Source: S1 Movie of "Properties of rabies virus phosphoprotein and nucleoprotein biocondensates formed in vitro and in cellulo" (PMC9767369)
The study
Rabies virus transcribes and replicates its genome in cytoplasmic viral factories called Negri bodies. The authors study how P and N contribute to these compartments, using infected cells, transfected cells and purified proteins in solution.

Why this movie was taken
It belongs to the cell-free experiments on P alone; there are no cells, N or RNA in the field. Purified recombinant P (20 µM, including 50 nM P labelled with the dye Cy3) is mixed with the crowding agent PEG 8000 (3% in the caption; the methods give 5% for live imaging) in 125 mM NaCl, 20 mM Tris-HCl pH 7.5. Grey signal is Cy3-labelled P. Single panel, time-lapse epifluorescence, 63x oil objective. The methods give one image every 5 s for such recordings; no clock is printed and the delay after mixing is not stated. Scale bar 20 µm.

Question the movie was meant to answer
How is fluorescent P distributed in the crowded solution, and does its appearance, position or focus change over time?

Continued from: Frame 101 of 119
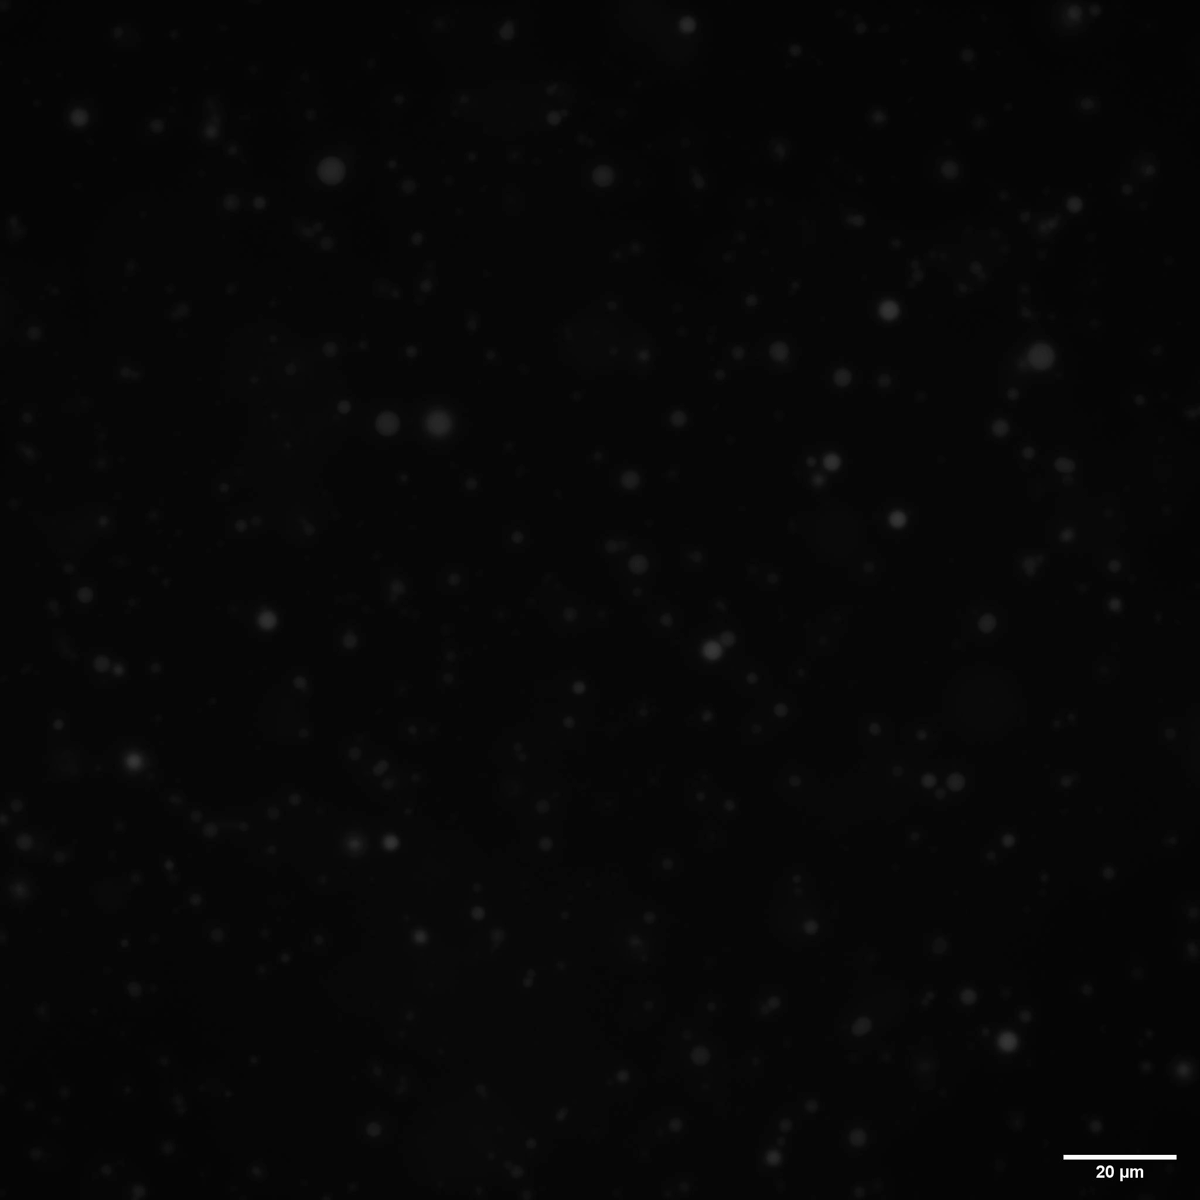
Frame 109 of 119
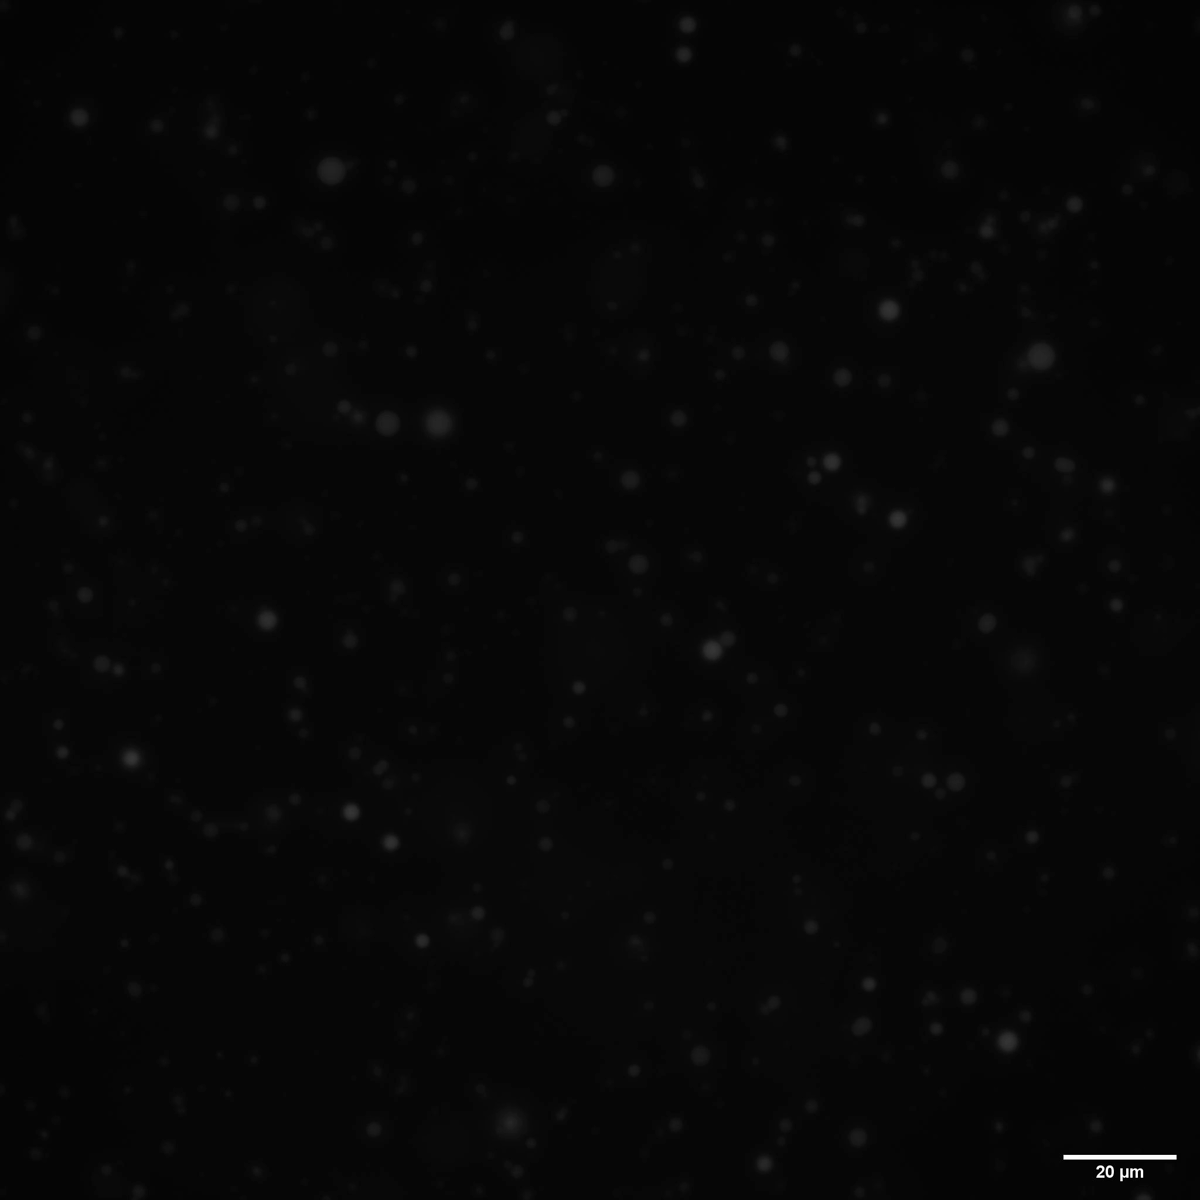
P condensates can leave the focal plane and come back intact. The lower-left body that blurred in the last interval is faint for the first 5 s, then sharpens within about 20 s and rests roughly 5-6 µm from where it had dimmed. This supports lift-off over dissolution: P stayed condensed and was only loosely held, if at all, near the glass.

Sedimentation continues at about 9 min. A large glow near the bottom appears within about 15 s but keeps a halo and shifts about 3 µm, so it is not yet anchored. Right of centre, two faint discs contract while drifting about 7 and 10 µm in the same direction, consistent with slow flow. Near the top, a compact P body arrives about 5-6 µm from a settled one.

The central pair is still two-lobed after more than 2 min, favouring slow relaxation, pinning or unequal heights. The small right-hand cluster sharpens without merging. Settled spheres still show no measurable growth.

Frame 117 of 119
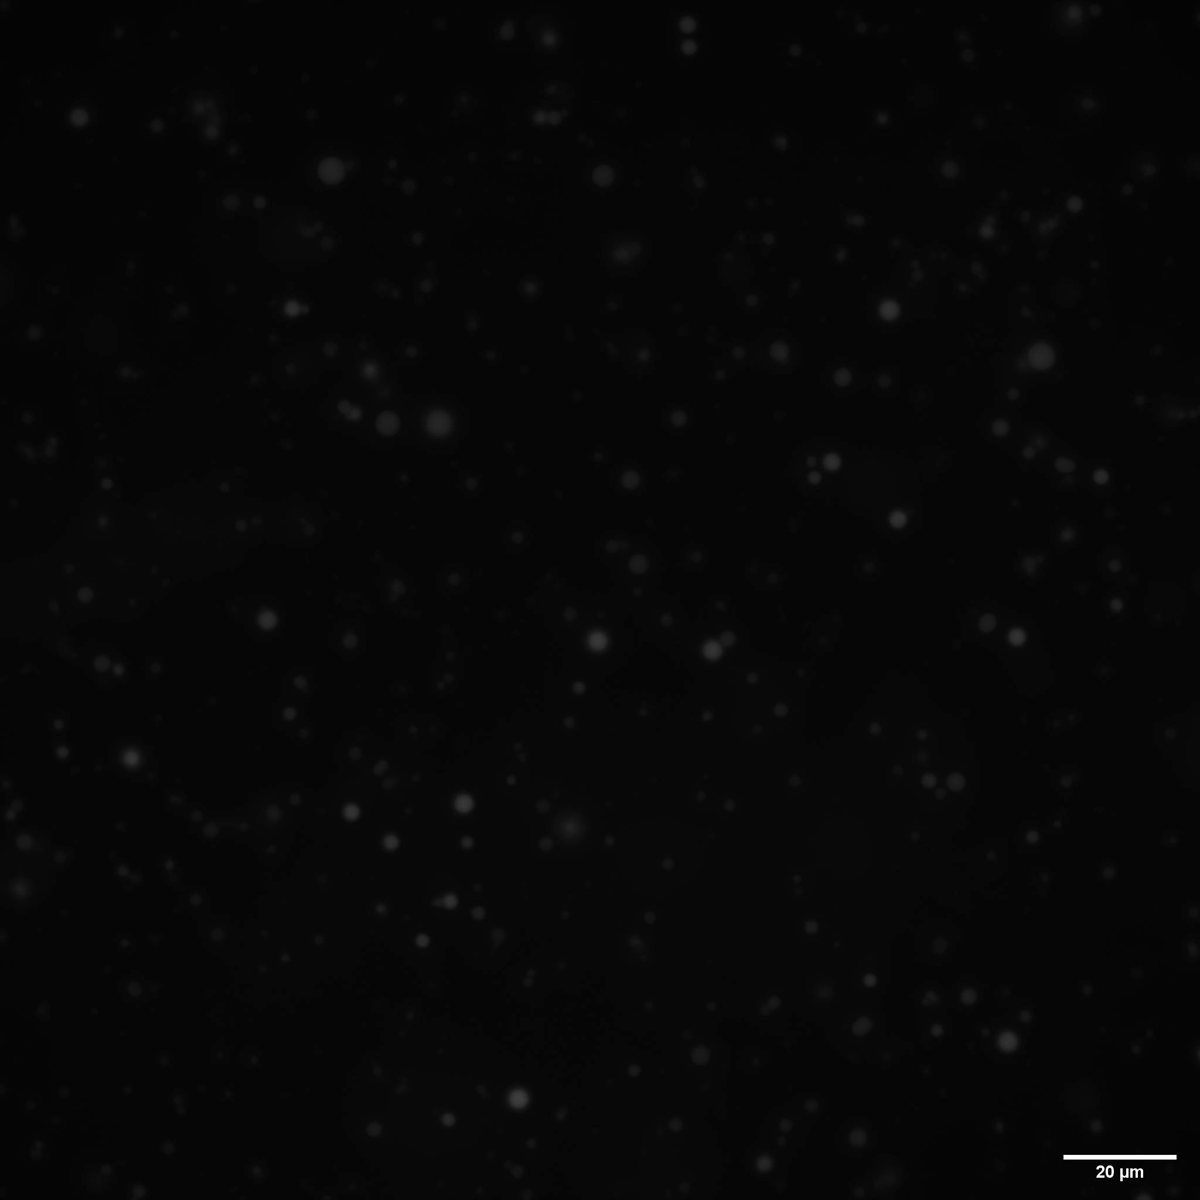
P condensates are still being delivered after nearly 10 min, with several large ones landing within these 40 s. One gives a new contact: beside the older sphere of the large pair, a small body sharpens within 10 s against a settled neighbour, their centres about 2 µm apart, and the two keep separate lobes for the remaining 35 s. Left of the central pair, a wide, barely visible disc contracts almost in place, blurs again for some seconds, and then sharpens, so it hovers before landing. Lower left of centre, another goes from broad glow to compact in about 10 s, and a third is now contracting nearby.

The large body near the bottom was indeed not anchored: it blurs and dims, then sharpens within seconds and ends about 4-5 µm from where it was. Its signal recovers, again favouring a brief rise over dissolution. The glow right of centre settles about 5 µm from an older neighbour.

Near the top, one loosely held P body moves 1-2 µm closer to its settled neighbour, leaving two distinct spheres. The central pair stays two-lobed after about 3 min. Settled spheres still show no measurable growth, so sedimentation explains the gain in this plane, while P's liquidity remains unproven.

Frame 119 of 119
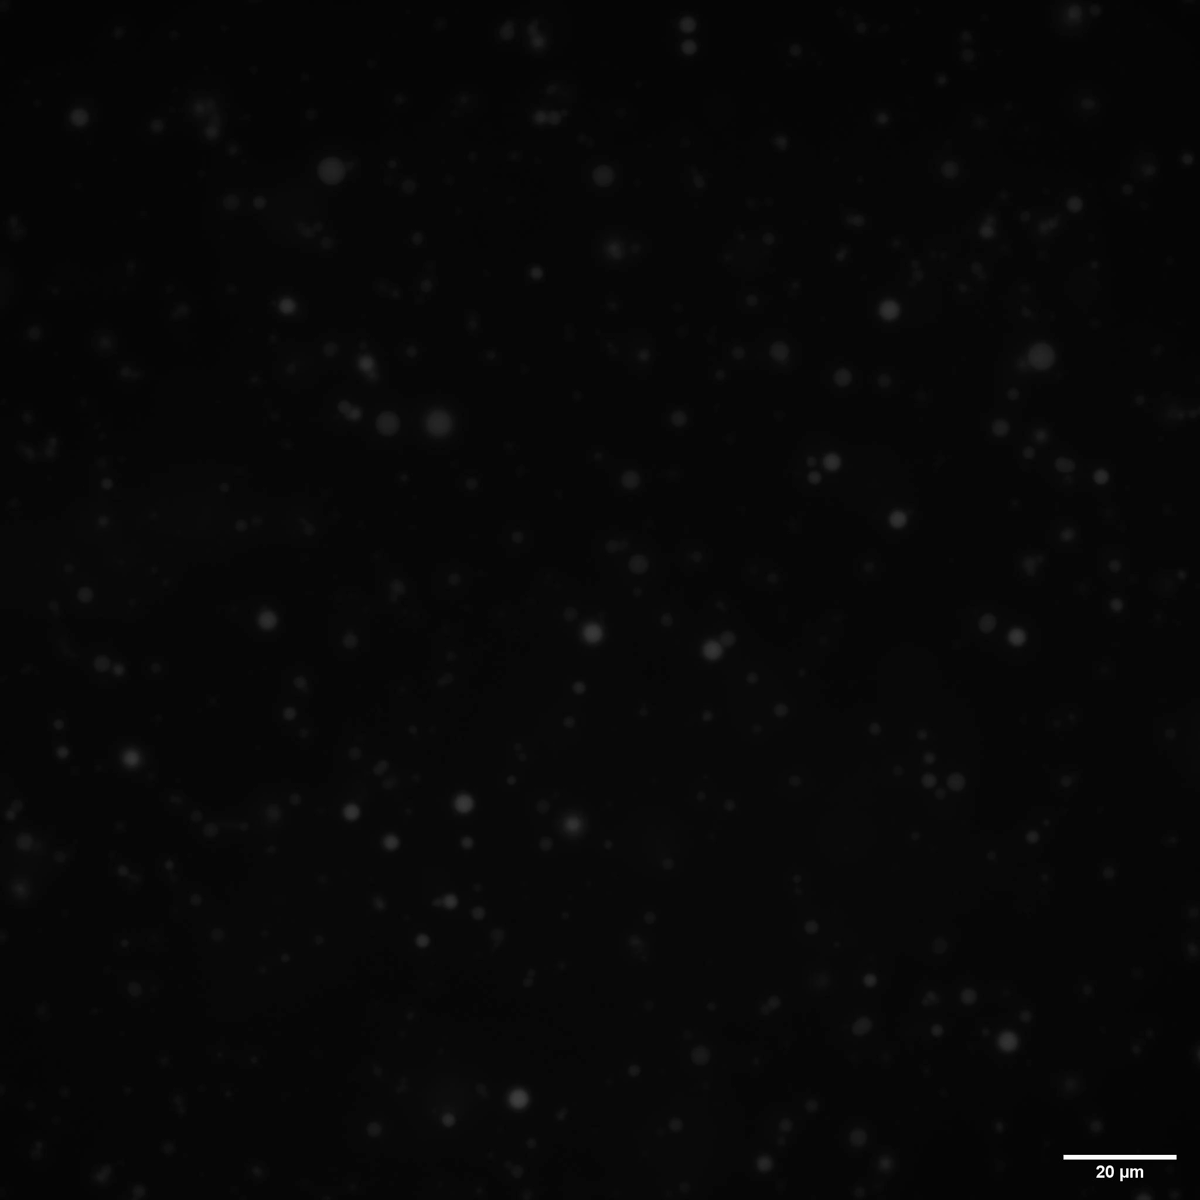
P condensates are still sedimenting and jostling as the recording ends at nearly 10 min. The body that was contracting lower left of centre goes from a broad glow to a compact spot in one 5 s step, then regains a slight halo, so it is probably still bobbing above the glass. The recent arrival left of the central pair was not anchored either: it shifts about 2 µm while staying compact.

In the upper left, a P body shifts about 1 µm and the small neighbour on its flank is no longer resolved. Fusion, overlap or separation in depth could each explain this.

The central pair stays two-lobed. Early settled spheres show no measurable growth, though their Cy3 signal is now less than half that at the start, most likely from bleaching. Overall, the movie shows that P condenses without N or RNA under crowding, and that its condensates change position and focus mainly by sinking, drifting and probably adhering. It does not establish that they are liquid; that needs resolved fusion or photobleaching recovery.

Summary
Rabies P, crowded by PEG, condenses without N or RNA. Its dimerization and long disordered regions probably supply weak multivalent contacts; in cells, the dimerization domain, part of the second disordered region and the N-RNA-binding domain are needed for N-P inclusions (PMC5498545). Demixing preceded frame 1, which already shows round P-rich bodies up to about 5 µm across. Over the next 9.8 min (at 5 s per frame), suspended condensates sank into the focal plane, presumably the glass. Each typically appeared as a broad, faint disc and then became compact, as the large body did beside the big sphere left of centre (about 2.3 to 4 min). Arrivals continued to the end, often drifting the same way, which suggests slow flow. Early settled spheres kept their place and size while their Cy3 signal fell steadily to a median of about 45%. Capture was often not immediate: from the first minute to the last, some bodies glided, wandered, or rose out of focus and returned intact. An upper-right doublet bobbed for about 2 min before it stuck. A central pair touched in projection from about 6.6 min and stayed two-lobed for about 3 min. No definite fusion was seen.

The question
P is concentrated in many separate, mostly round condensates surrounded by a dim phase. Their position and focus change mainly by sinking, drifting and probable adhesion. The movie answers this clearly for distribution (frame 1) and for descent: faint disc at 28, bright body at 50, unmoved at 119. Appearance changes too. Settled spheres dim from the start, to about 75% by frame 37 and 62% by frame 61, without shrinking, while fresh arrivals are bright, so bleaching is likelier than loss of P. The movie does not show how condensates nucleate. It does not settle whether they are liquid: one arrival snapped onto a settled body between frames 13 and 14 and the two then looked like one, but a lasting halo leaves stacking possible. The paper's S2 and S3 movies, from the same conditions, do show P bodies merging, some rounding within one to three frames, others stopping as a teardrop or oval.

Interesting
1. Dimming follows time in view. In the touching central pair, the older, smaller member stays at about 47% of its neighbour's peak signal for 3 min (frames 81 to 119). P may exchange slowly between condensates, though size, height and weak contact could contribute. Low to moderate confidence; test by half- and whole-body FRAP and by varying illumination.

2. Joined bodies keep two lobes. The upper-right doublet turned freely above the glass (frames 4 to 8) without rounding up, and its lobes stayed about 1.6 µm apart from frame 25 to 119, so pinning is not the whole explanation. P may be viscous or gel-like, or its surface may resist merging. Since S3 shows rapid merging, bodies may differ or stiffen with age. The purified P of human metapneumovirus and of a plant rhabdovirus also forms droplets alone (PMC9239117, PMC8887900). Optical-tweezer fusion of fresh and aged samples, with confocal z-stacks, would separate these.

3. Some P bodies stay put while others glide or rise intact throughout. Adhesion may mature slowly, or early spheres may already have wetted the glass; the large late sphere keeps a halo while its equally wide, older neighbour is sharp. Moderate confidence in the mobility, low in the cause. Compare coatings and salt, using side-view imaging and tracer beads to measure flow.

